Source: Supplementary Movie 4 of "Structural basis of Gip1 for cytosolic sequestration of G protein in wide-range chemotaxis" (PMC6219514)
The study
The authors study Gip1, a protein that binds heterotrimeric G proteins in the social amoeba Dictyostelium discoideum. They solve the structure of its G protein-binding region, mutate it, and test how cells carrying different versions of Gip1 behave in gradients of the chemoattractant cAMP.

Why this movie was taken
It is one of a set of four micropipette assays comparing gip1-null cells that carry vector alone, wild-type Gip1 or one of two Gip1 mutants. Here the gip1-null cells express wild-type Gip1 tagged with GFP and Flag. Cells were developed beforehand to make them able to respond to cAMP, then seeded on a glass-bottom dish. A micropipette filled with 100 µM cAMP, under constant pressure, makes the gradient; its tip is near the centre of the field and its shaft enters from the right. Single panel, greyscale, apparently transmitted light; no fluorescence colour is visible. Frames are 1 min apart for 120 min. Scale bar 50 µm.

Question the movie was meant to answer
How do these cells move over time, at different positions relative to the pipette tip?

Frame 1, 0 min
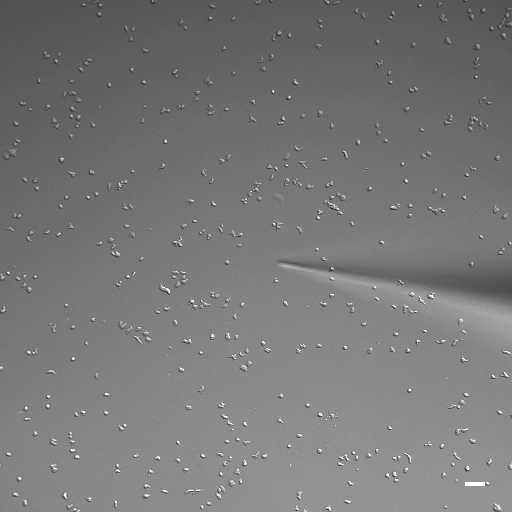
These are starved, developed Dictyostelium amoebae, which at this stage hunt for cAMP in order to aggregate. From other work, cAMP binds the receptor cAR1, which activates the heterotrimeric G protein Gα2βγ. Ras, PI3K and other pathways downstream then bias actin polymerisation toward the up-gradient side, while myosin II contracts the rear. Gip1 binds the G protein and holds part of it in the cytosol, and cAMP stimulation moves G protein to the membrane. This is thought to keep cells sensitive to direction when cAMP is high enough to occupy most receptors. The null cells here carry wild-type Gip1, so the movie tests whether restored G-protein shuttling supports migration both far from the pipette and close to it, where receptors are probably near saturation.

At the start the population shows no collective direction. Cells lie scattered on every side of the tip, singly or in small clumps, with no accumulation around it. Many are round or compact, while others are short and irregular with small protrusions, and the few elongated ones share no common axis. The cells therefore seem attached and partly motile but not yet visibly oriented. A single frame cannot show movement, and without fluorescence the location of Gip1 is not visible.

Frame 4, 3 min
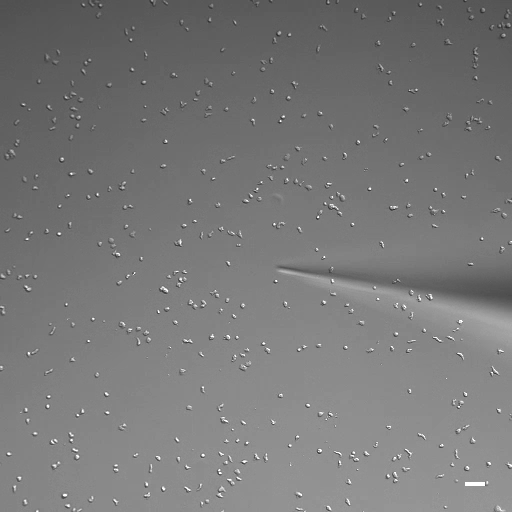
A few amoebae are beginning to polarise, but the population has not yet started to converge. The clearest cases lie several hundred micrometres from the tip, beyond the lower side of the shaft. Several cells there stretch from compact shapes into slender ones with their long axes roughly toward the tip, and they creep about one cell length that way. Actin-driven protrusion is probably settling at one end while myosin II holds the rear. Elsewhere, elongated cells still point in mixed directions, so this is only a hint of chemotaxis.

Cells nearest the tip stay mostly rounded and almost in place. Sudden, strong receptor occupancy may have made them round up, as cAMP does in other assays, or they may not yet have adapted enough to read the gradient. They could also simply be less motile, and three minutes cannot separate these. The pipette itself drifts slightly, while neighbouring cells hold position, so the creeping is real migration.

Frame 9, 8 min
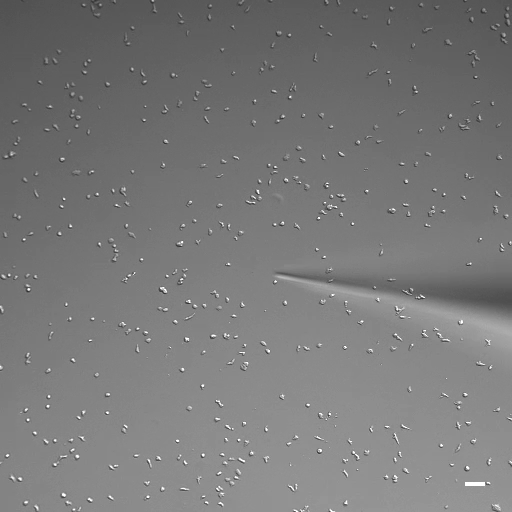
The amoebae farther out have moved from tentative polarisation to sustained migration, while those nearest the source still barely move. Beyond the lower side of the shaft and farther below, several cells keep a slender shape and advance roughly up-gradient along fairly steady paths. The clearest cover about 40–50 µm in five minutes, near 10 µm/min. Their persistence suggests that front actin assembly and rear myosin II contraction now hold one stable axis, which strengthens the earlier hint of chemotaxis.

The response is patchy: about three quarters of the cells move less than a cell length, and compact, nearly stationary cells sit beside moving ones even far from the tip, so local cAMP level cannot be the whole explanation. Uneven development or adhesion probably contributes. Around the tip, cells remain rounded with little net movement; near-saturated receptors could explain this, but so could slow adaptation. Some cells near the shaft touch and bunch as they advance, but no streams have formed. The pipette drifts a further 15 µm or so, about 30 µm since the start, slightly shifting the source.

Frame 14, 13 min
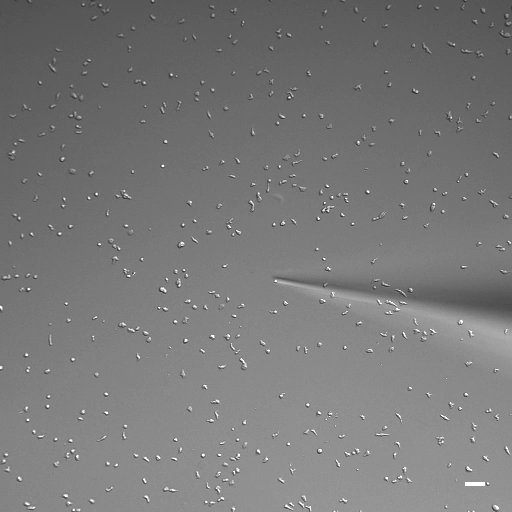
More amoebae have become polarised and are now migrating up-gradient, and the response has spread to cells above the shaft and far beyond it. Along the shaft, cells that had bunched stretch out and advance toward the tip in a loose, staggered group, the fastest still covering roughly 10 µm/min. A looser group behind them follows more slowly. Some cells now lie roughly parallel, as they would if sharing one gradient direction. Self-secreted cAMP could also be recruiting followers, but no continuous head-to-tail stream has formed. Farther out, some elongated cells still point across the gradient, so polarity is ahead of accurate steering there.

Cells closest to the tip remain rounded and nearly fixed, as do many on the side opposite the shaft. Because immobile cells also lie well away from the tip, receptor saturation cannot be the whole cause; uneven developmental competence or adhesion probably contributes. The restored Gip1 has not yet produced visible accumulation at the source.

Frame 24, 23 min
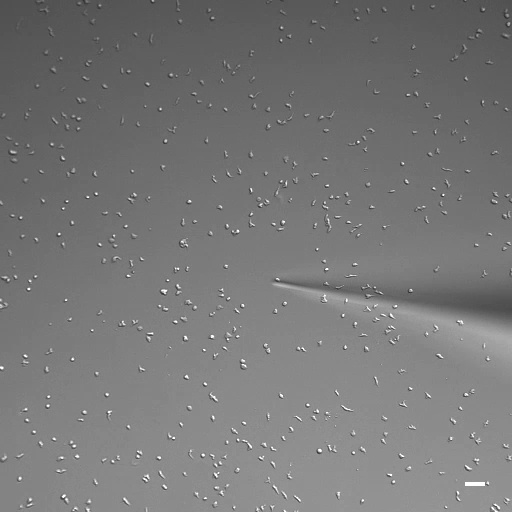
The amoebae beyond the lower side of the shaft now steer as well as migrate. Several elongated cells farther out advance almost straight up-gradient, covering about 90–110 µm in ten minutes, so their fronts probably keep being renewed on the same side. One migrates past a rounded cell that does not move. Cells in nearly the same surroundings therefore respond very differently, which favours a difference in competence or adhesion over local cAMP level alone.

The loose groups along the shaft keep converging but seem slower, near 5–7 µm/min, and their leaders are still more than 100 µm from the tip. These cells change shape often, branch and jostle, so contact, competing protrusions or higher receptor occupancy could each be slowing them. They form no continuous stream. Above the tip, some cells elongate and shift toward it.

Cells nearest the tip and many opposite the shaft remain rounded and almost fixed, so there is still no accumulation at the source. Whether Gip1 supports migration close in remains open.

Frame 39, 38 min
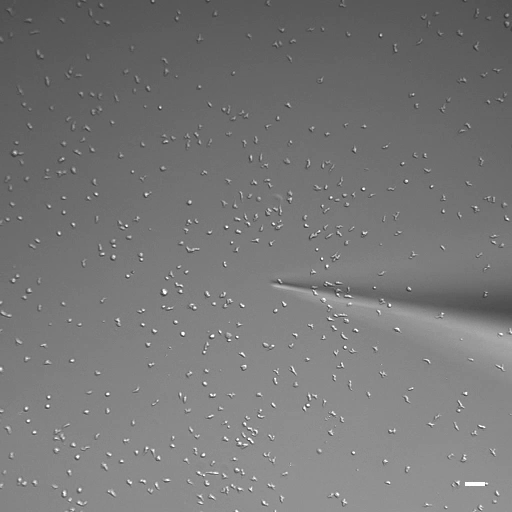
The amoebae are now clearly converging from several sides, but they gather in a loose crescent short of the source. Along the shaft, trailing cells advance about 120 µm in 15 minutes (near 8 µm/min), passing rounded cells that stay in place. They close up on leaders that shift only a few tens of micrometres and remain roughly 100 µm from the tip. The group therefore compacts as the front slows. Beyond the tip's upper side, a second loose crowd becomes denser, and more cells migrate up from far below.

Many leaders remain elongated or branched, so they have not lost motility or polarity outright. Rising receptor occupancy may weaken the directional difference they read, but crowding or contact could also hold them back. Self-secreted cAMP may assist recruitment, although the cells still form no continuous streams.

The few rounded cells nearest the tip remain nearly fixed. Restored Gip1 is thus compatible with long-range chemotaxis, while entry into the highest cAMP region is not yet visible.

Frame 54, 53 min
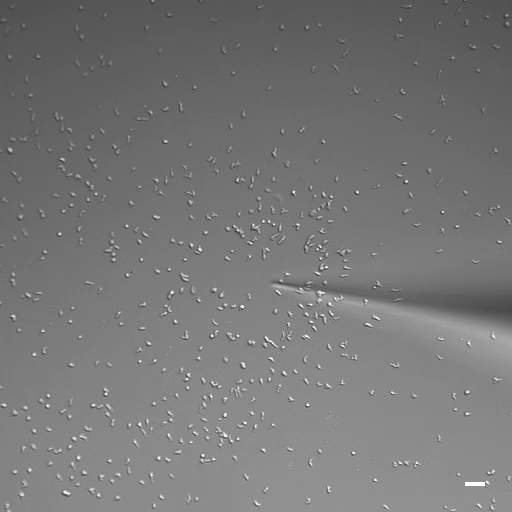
The amoebae keep converging from several sides, and the crescent closes to a tighter, uneven arc around the tip. Cells far below the tip advance as a loose, elongated group, typically by 75 µm and at best by about 115 µm in 15 minutes (5–8 µm/min). They head mostly across toward the ground ahead of the opening rather than at the opening itself. The cAMP they follow may therefore extend forward from the tip, perhaps carried by outflow.

Most shaft leaders have crept from about 100 to 70 µm from the tip, at only 2–3 µm/min, and crowds above the tip have closed to 80–90 µm. A few forerunners have gone farther. A compact cell 60 µm below the tip elongated and moved to about 25 µm, and another left the leaders and reached about 45 µm. Single cells can thus steer close to the source. Higher receptor occupancy would fit the slowing of the rest, and so would crowding, because leaders jostle as followers arrive.

A few cells line up in short files, yet no continuous streams form. Opposite the shaft, some compact cells change shape without much net travel, so motility and directed movement seem separable there. The cell over which the pipette drifted earlier still sits beside the opening.

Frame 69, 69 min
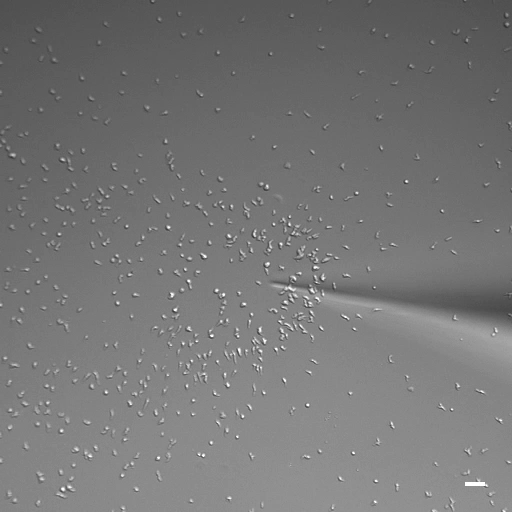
The amoebae keep converging, and the crescent thickens into a dense crowd flanking the tip. The large lower group has advanced by about 55–105 µm in 16 minutes, its fastest cells by 150 µm, leaving the ground behind it thinner. Many of its cells are slender and nearly parallel. They travel across toward the ground ahead of the opening rather than converging on it, and cells above move down to the same zone. The gradient is therefore probably not centred on the tip, though added cAMP relay between neighbours could also align cells. They advance as a broad front rather than in continuous streams.

The forerunners do not go on to the opening. The one below hovers at 25–40 µm and is joined by followers, the one above stays near 50 µm, and the cell long beside the opening crawls back along the shaft. The innermost shaft cells are now about 45 µm away, and a cell opposite the shaft comes within about 30 µm. Direction sensing thus works to a few tens of micrometres, but closer in it may weaken through receptor saturation or contact.

Opposite the shaft, several rounded cells remain fixed and the ground beside the tip is sparsely occupied. A few bright lumps may be cells sticking together.

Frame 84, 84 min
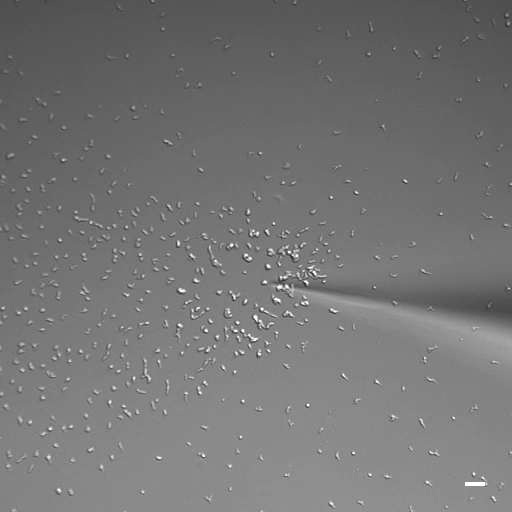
The amoebae now reach the source. Leaders from the shaft side clump against the shaft just behind the tip, and from about 75 min one or two cells lie at or within about 20 µm of the opening. Cells with wild-type Gip1 can therefore enter the highest cAMP region, although slowly; this fits restored G-protein shuttling keeping direction sensing usable there, but is not proof. Below the tip, the nearest cells stay about 65–95 µm away while followers advance at 4–5 µm/min, so the lower crowd compacts and the ground behind it thins. Cells above and below keep moving toward the line ahead of the opening. The broad sector opposite the shaft now holds about twice as many cells as any other, although its ground nearest the tip remains sparse.

Neighbouring cells increasingly stick together. Bright lumps form in the inner crowd, and short files 50–80 µm long appear farther out. Not all files point at the pipette, so cells are probably also following one another through contact adhesion and secreted cAMP, as in natural aggregation. These are fragments rather than continuous streams.

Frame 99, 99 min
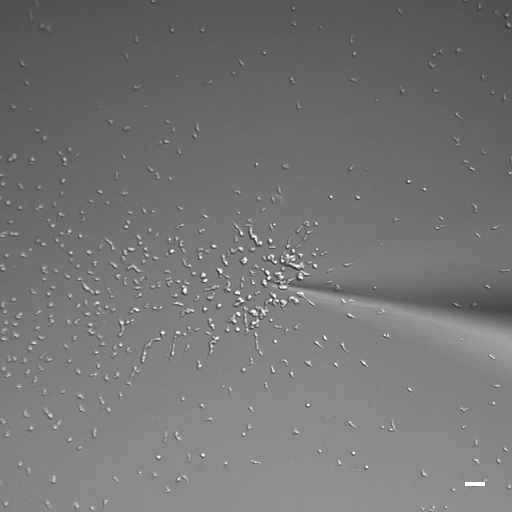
The amoebae increasingly travel as linked files as well as single cells, while the crowd tightens around the source. Along its lower margin, head-to-tail files persist and some lengthen; the longest is about 90 µm, with a cell or two lining up behind. Shorter files converge from above and beside the shaft. Other work shows that polarised cells release cAMP mainly from their rear and adhere to neighbours, so relay probably recruits these followers. The files now point more consistently inward than at 84 min, but some below lead into a clump still about 80–90 µm from the tip, which may act as a secondary attractant source.

Near the opening, several cells now cluster, and the sparse ground opposite the shaft is filling. Cells with wild-type Gip1 thus keep entering high cAMP, strengthening the case for usable direction sensing there, although relay and adhesion now complicate that reading. A few rounded cells farther away remain fixed, consistent with uneven competence.

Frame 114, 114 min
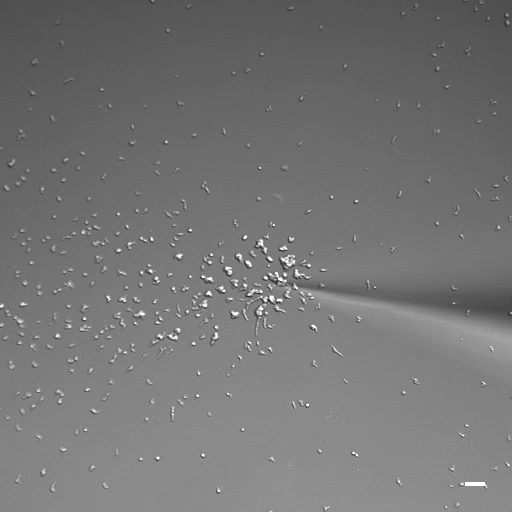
The amoebae are shifting from forming files to condensing into clumps, both at the source and away from it. Followers join the longest file below the crowd, extending it to roughly 140 µm by 101–104 min. Its leader then hardly advances while the rear catches up, so the file shortens into an irregular clump still about 300 µm from the tip. Files above the tip also disappear as cells there bunch into a compact cluster. One file near the shaft persists, leading into the clump below the tip.

Clumping so far from the source strengthens the secondary-centre idea: neighbours probably adhere and read each other's cAMP, in competition with the pipette. A cAMP background built up over two hours could also be flattening the gradient and slowing leaders.

Several cells remain clustered at the opening, so access to high cAMP is sustained. Local clumping now makes restored Gip1's contribution harder to isolate, and stragglers still lie scattered farther out.

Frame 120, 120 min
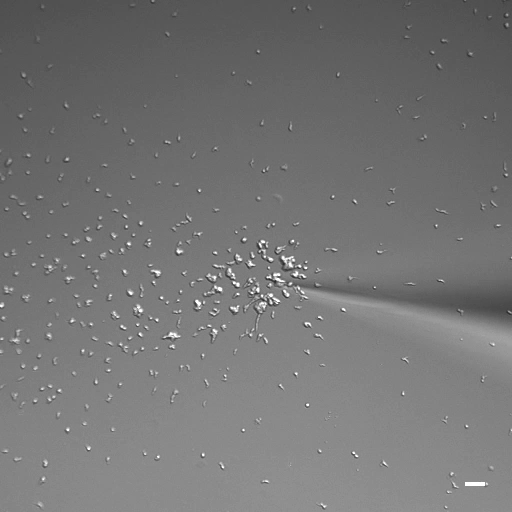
The amoebae are now aggregating locally as well as chemotaxing. Opposite the shaft, elongated followers merge into the clump nearly 300 µm from the tip. Another clump, about 340 µm away, loosens into a rosette and then tightens. Neither gains ground on the pipette in six minutes, so adhesion and locally relayed cAMP probably now rival its gradient there, although crowding or a flattened gradient could also stall them.

Closer in, the cluster just above the tip compacts, and cells at the opening stay put. The file into the clump below the tip persists and forks at its tail, where recruits probably join. Most cells in the field lie opposite the shaft, in the zone toward which cells above and below have been migrating.

Overall, cells with wild-type Gip1 steer well from afar and enter high cAMP slowly and late. Only a few scattered cells remain rounded and fixed; most that were still early on have since become motile. Attributing entry to Gip1 depends on comparison with the null and mutant movies.

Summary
Starved Dictyostelium amoebae are known to read cAMP through receptors and heterotrimeric G proteins, which bias actin assembly to the up-gradient front while myosin II contracts the rear. Gip1 keeps a reserve of G protein in the cytosol, and cells lacking it lose chemotaxis especially at high cAMP (PMC8369479). Here, gip1-null cells carry wild-type Gip1.

At 0 min the cells lay scattered without shared direction. From 3 to 13 min some polarised and migrated up-gradient at up to about 10 µm/min. By 38–53 min they had converged into a crescent whose leaders slowed to 2–3 µm/min about 70 µm from the tip, while two forerunners reached 25–45 µm and then stalled. From about 75 min cells reached the opening, and by 84 min they clustered at the shaft just behind it and short files had formed. A lone cell at the tip from 13 min is not entry, because the tip drifted about 40 µm onto that spot; it later crawled away. From 99 to 120 min files condensed into clumps, probably through cell adhesion and relayed cAMP, some about 280–340 µm from the tip.

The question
Largely answered. Cells far from the tip polarise early and steer over hundreds of micrometres. Cells closer in slow down, and sustained clustering at the opening appears only around 75–84 min and persists to 120 min. Direction sensing therefore remains usable near the source, though entry is late and uneven: ground just opposite the shaft stays sparse at 84 min and fills later. After 84 min, adhesion and probable relay confuse the reading. In the companion movies, vector-only null cells and D208A cells also migrate inward but at 120 min mostly remain in a ring or arc well short of the tip. Of cells within 400 µm, about 6% in each lie within 100 µm, against about 13% for ΔC-tail and at least 20% here. This supports Gip1 helping cells enter high cAMP, but it is one movie per strain, with different starting densities. The movie cannot show cAMP level, receptor occupancy or Gip1 location.

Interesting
1. Clumps form and stall about 280–340 µm from the pipette (114–120 min). Cells may have built secondary cAMP centres that rival it. Confidence is moderate; a flattened gradient is an alternative. Test with a cAMP reporter, or in cells lacking adenylyl cyclase A.

2. Many rounded cells stay in place at first while neighbours migrate past, but most start later: the share of tracked cells that barely move falls from about half at 13–23 min to under a fifth by 68–83 min. A few, including one well below the tip, stay fixed from 0 to 120 min. The first suggests a delayed response or development, the second uneven competence, Gip1 expression, adhesion or viability. I am confident of the difference, not its cause. Test by imaging Gip1-GFP level, a cAR1 reporter and a viability dye in tracked cells.

3. Cells above and below aim not at the tip but at ground roughly 100–150 µm ahead of it (30–100 min), and the crowd ends mostly opposite the shaft. Outflow may carry cAMP that way, or cells already there may attract others. Confidence in the offset is good, in its cause low; paths in the companion movies also fit points off the tip, on different sides, so it is probably not a Gip1 effect. Test with dye in the pipette, altered pressure or pipette direction, and wider-field tracking.

